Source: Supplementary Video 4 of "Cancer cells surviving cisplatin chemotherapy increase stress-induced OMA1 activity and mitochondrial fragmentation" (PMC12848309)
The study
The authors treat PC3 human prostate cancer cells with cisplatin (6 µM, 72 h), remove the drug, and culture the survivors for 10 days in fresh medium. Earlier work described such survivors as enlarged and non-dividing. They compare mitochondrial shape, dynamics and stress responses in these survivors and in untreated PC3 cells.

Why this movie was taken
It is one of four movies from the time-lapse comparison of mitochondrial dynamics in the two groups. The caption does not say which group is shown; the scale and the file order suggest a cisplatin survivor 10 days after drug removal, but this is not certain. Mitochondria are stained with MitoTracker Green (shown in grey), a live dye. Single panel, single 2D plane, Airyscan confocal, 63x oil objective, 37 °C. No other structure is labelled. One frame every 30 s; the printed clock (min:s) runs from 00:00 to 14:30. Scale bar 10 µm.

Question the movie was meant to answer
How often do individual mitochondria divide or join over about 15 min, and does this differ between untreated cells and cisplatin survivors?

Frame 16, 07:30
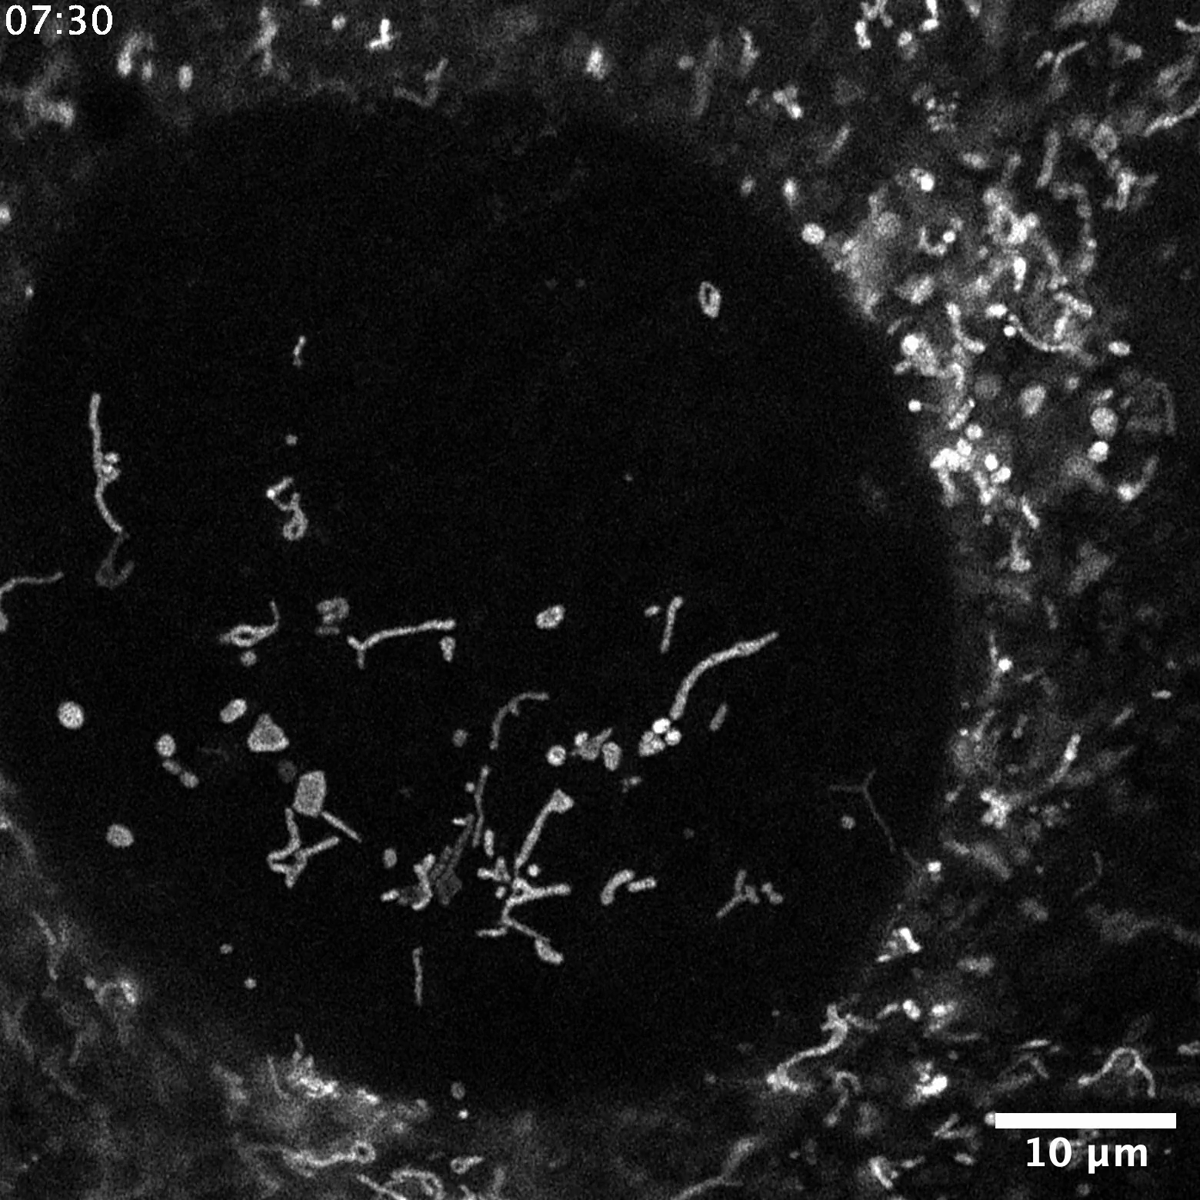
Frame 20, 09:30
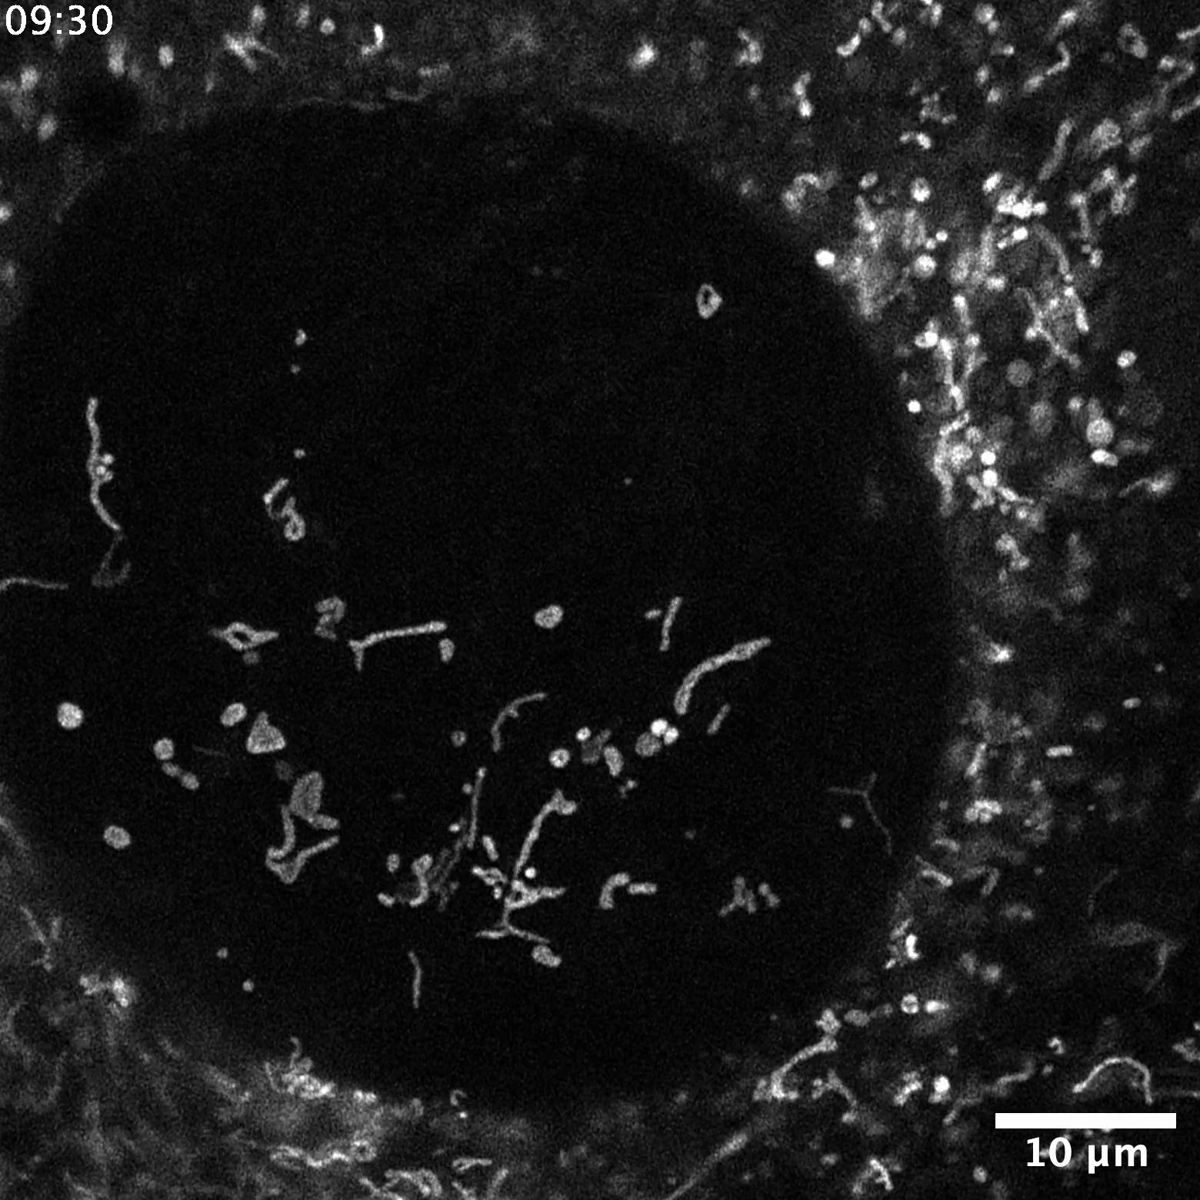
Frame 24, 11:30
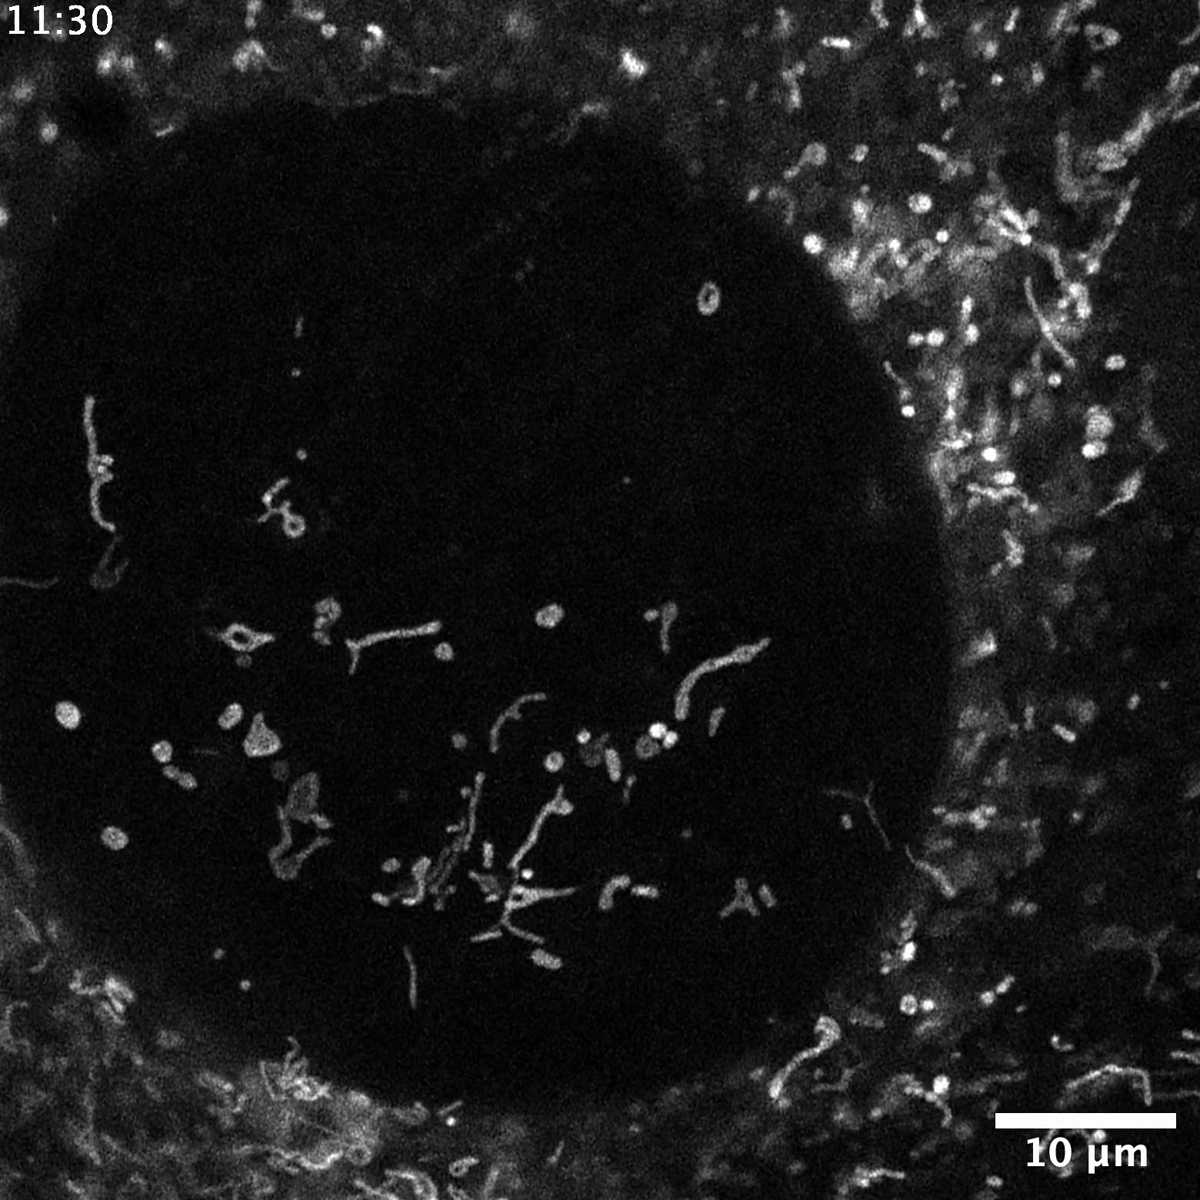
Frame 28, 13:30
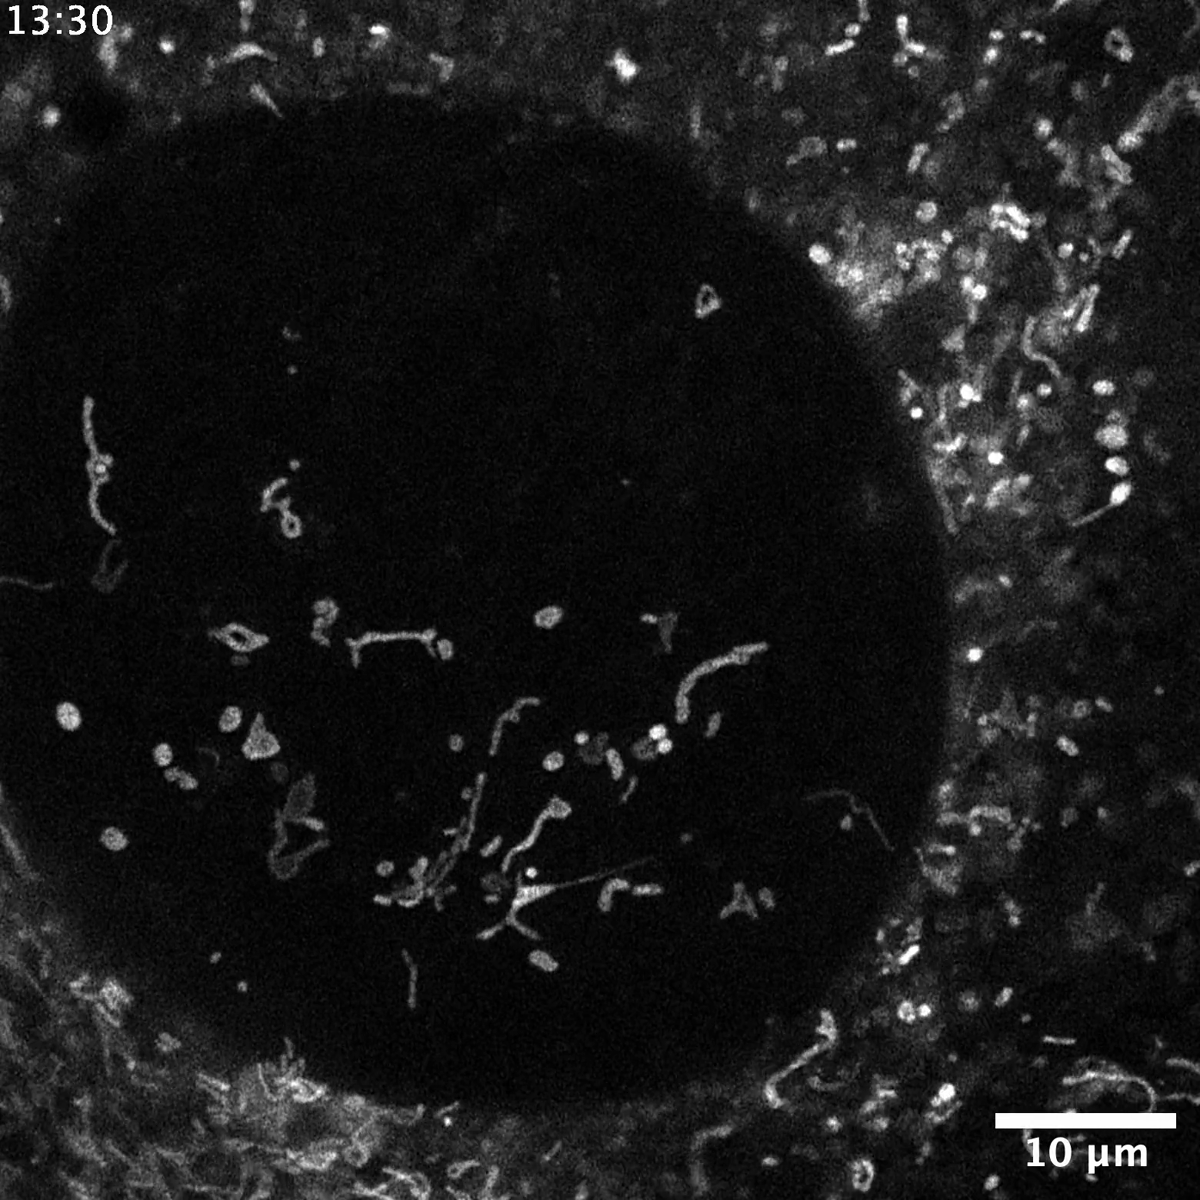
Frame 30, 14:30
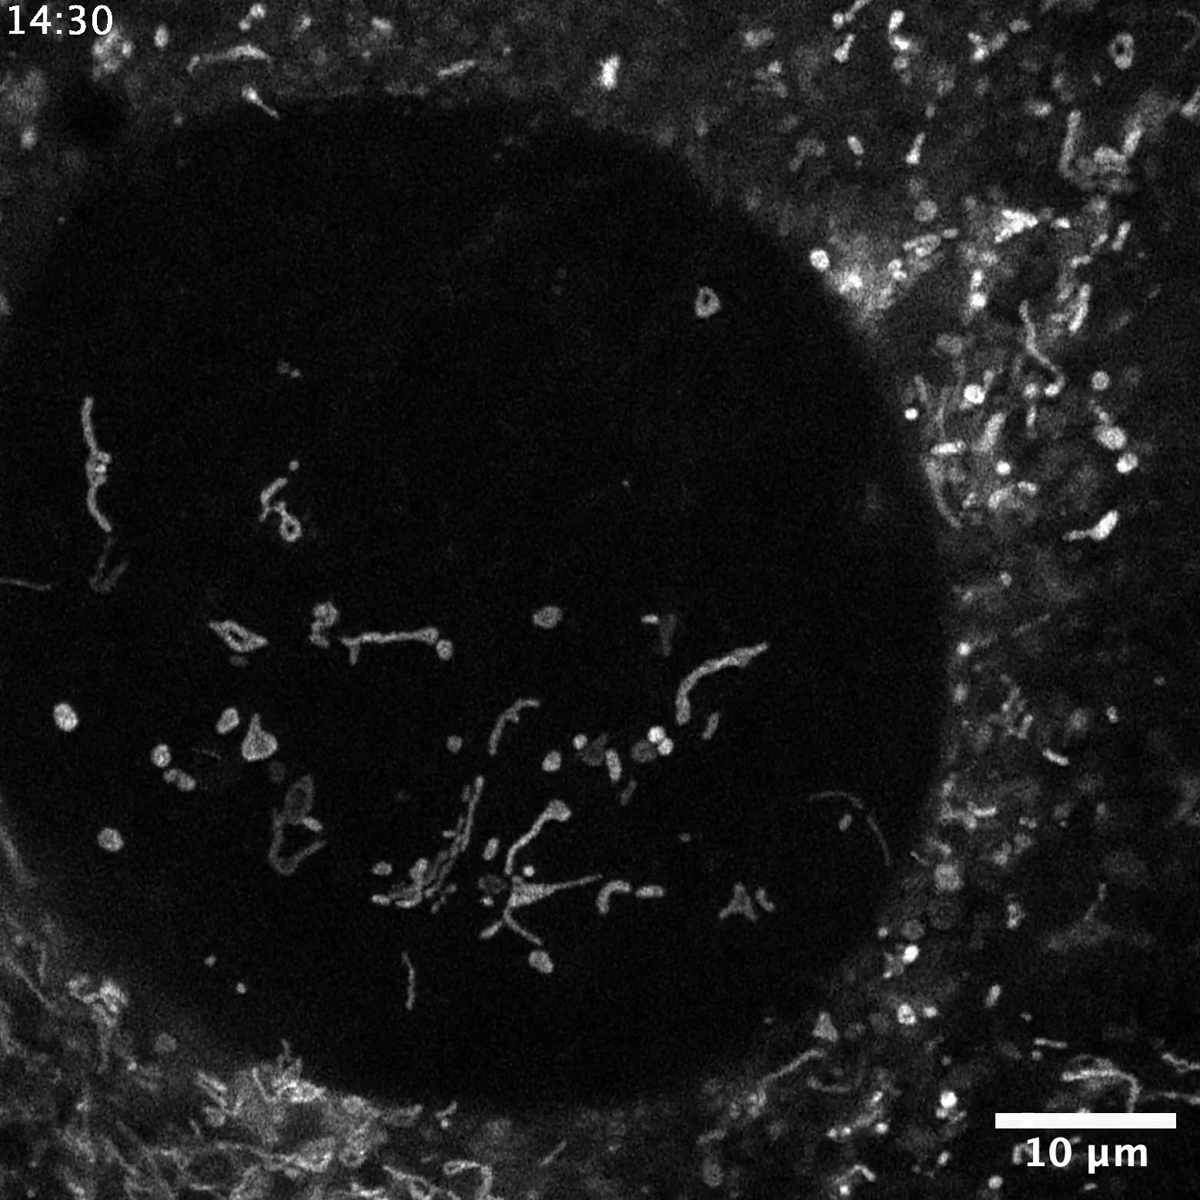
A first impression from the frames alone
Two mitochondria fade and swell together after coming into contact. The loop's arm reaches the swollen body by about 08:30, then both dim and the loop's base widens into a pale sac, while a stub on the body and touching spheres elsewhere stay bright. One reading is a fusion pore that lets permeability or potential failure pass from one to the other. Independent failure or shared light damage fits too. If contact passes failure on, joining could be harmful in stressed cells.

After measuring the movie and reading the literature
Two touching mitochondria fade one after another
In one pair in one (presumed chemotherapy-surviving) cancer cell, a swollen mitochondrion and the looped one that had just rejoined it lost their dye about a minute apart; this could be failure passing through the join, or two light-damaged organelles failing close together in time.

What would decide this comes first. To show that failure passes from one mitochondrion to another, one needs a marker of continuity, a potential dye and many joined and touching pairs. None is available: the movie has one dye, one plane, and one pair whose re-joining I measured. The one test that could be made, whether touching a failing mitochondrion predicts failing, went against a general rule: 6 of 7 such neighbours, judged by eye, stayed bright.

What is seen is solid. Relative to the bleaching of 22 tracked mitochondria, the swollen body fluctuates between about 0.84 and 1.03 until frame 18, then falls to 0.26; the loop holds until frame 19, then falls to 0.49. Most nearby controls are steady, with two small spheres sagging to 0.74-0.79 before recovering. Fitted onsets are 17.7 for the body core (16.6 for its summed signal) and 19.5 for the loop, whose three parts start together.

The contact history corrects the first report. The two are apart at frames 1-5, touch at 6-12, part at 13-15 and join again at 16-18, with no gap afterwards. The first contact had no effect, although the body was not yet failing then. "Swell together" is only half right: the body was swollen from frame 1 and shrinks, and the loop's base widens at frames 21-23 but is narrower again later. The stub is drawn into a thin line at frame 16, dims with the body and partly recovers.

What is untested is cause. The order fits transfer through the join. But at least four other mitochondria in this cell failed without a fading partner, so individual failure is common, probably light-driven in a stressed cell; that too is inference. A rough simulation gives 4-20% for a chance coincidence, more if onsets cluster. The body's onset overlaps the join, so the join may even be an effect of the failure. I put coupled failure in this pair at about 30%, and the full novel reading at 22%.

The other three movies gave no case, with only 25 trackable mitochondria. The source paper, in the passages and Figs 1, 3, 4 and S1 that I examined, uses the movies only for fission and fusion rates; supplement pages 3-6 were not viewed. The nearest paper opened, PMC3981180, shows brief potential flashes passing between contiguous mitochondria. What is left as new is one instance of lasting failure following a re-formed join: a lead, and a warning that some mitochondria may be failing under the light while fusion is counted.

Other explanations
1. Independent failure, or a common trigger such as light, local oxidants or the pull that stretches the stub at f16 (about 60%). For: at least 4 faders with no fading partner, 6 of 7 touching neighbours spared, stub and body onsets agree (17.8, 17.7). Against: close order after the lasting join; a diffusing trigger should also hit the spared neighbours.
2. Failure coupled through the join (about 30%). For and against as above; mechanism untested.
3. Already one organelle, linked out of plane (about 5-10%). Against: gaps at f1-5 and f13-15. A single plane cannot exclude it.
4. The join is an effect of the failing body rather than a cause. Body onset (16.6-17.7) overlaps the join (16-18); not excluded.
5. Dye dilution between unequal matrices. Against: both partners fall, to 0.26 and 0.49; mixing cannot lower both.
6. Focus, drift, bleaching, display. Against: nearby mitochondria largely steady, stub partly recovers. No z stack, so focus is not absolutely excluded.

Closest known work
Nearest, opened (passages): PMC3981180, pH and potential flashes spreading between contiguous mitochondria, proposed through OPA1-dependent fusion pores, without matrix protein mixing; in 4% depolarisation outlasts the flash by seconds. Same: a functional event shared through contact. Differs: transient and immediate, with pH and potential measured; here lasting dye loss, 55 s lag, no such measurement. What is left as new: one instance of lasting failure in order after a newly re-formed join, cause unknown.
PMC4244163 (opened): light-triggered pore opening in single mitochondria; reversible, no contact test.
PMC3150422 (opened): simulation of ROS passing between neighbours without membrane join.
PMC3755340 (opened): Bax/Bak needed for pore-dependent swelling; cites Whelan 2012 (PMC3340068), which could not be opened and may be closer.
PMC3359327 (search abstract only): kiss-and-run patterns, no failure.

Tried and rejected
Segmented stub total at f16 is invalid (mask leak), not used. Disc tracking of A1, A2, Asaus, Abl, n529, star_l in a check drifted off target; the left cluster was remeasured: sac onset 8.5, right tail 10.5, right middle 9.5, left rod 7.6 with a very slow fit. A second sequential pair there was considered and not claimed. The idea that contact long preceded fading and was irrelevant was dropped, because the bridge breaks at f13-15 and re-forms. My earlier statement that the body was flat at 0.94-0.98 to frame 18 was wrong (dip to 0.84 at f15) and is corrected. The screen of other movies has low coverage. Not run: bridge measurement for the other touching pairs.

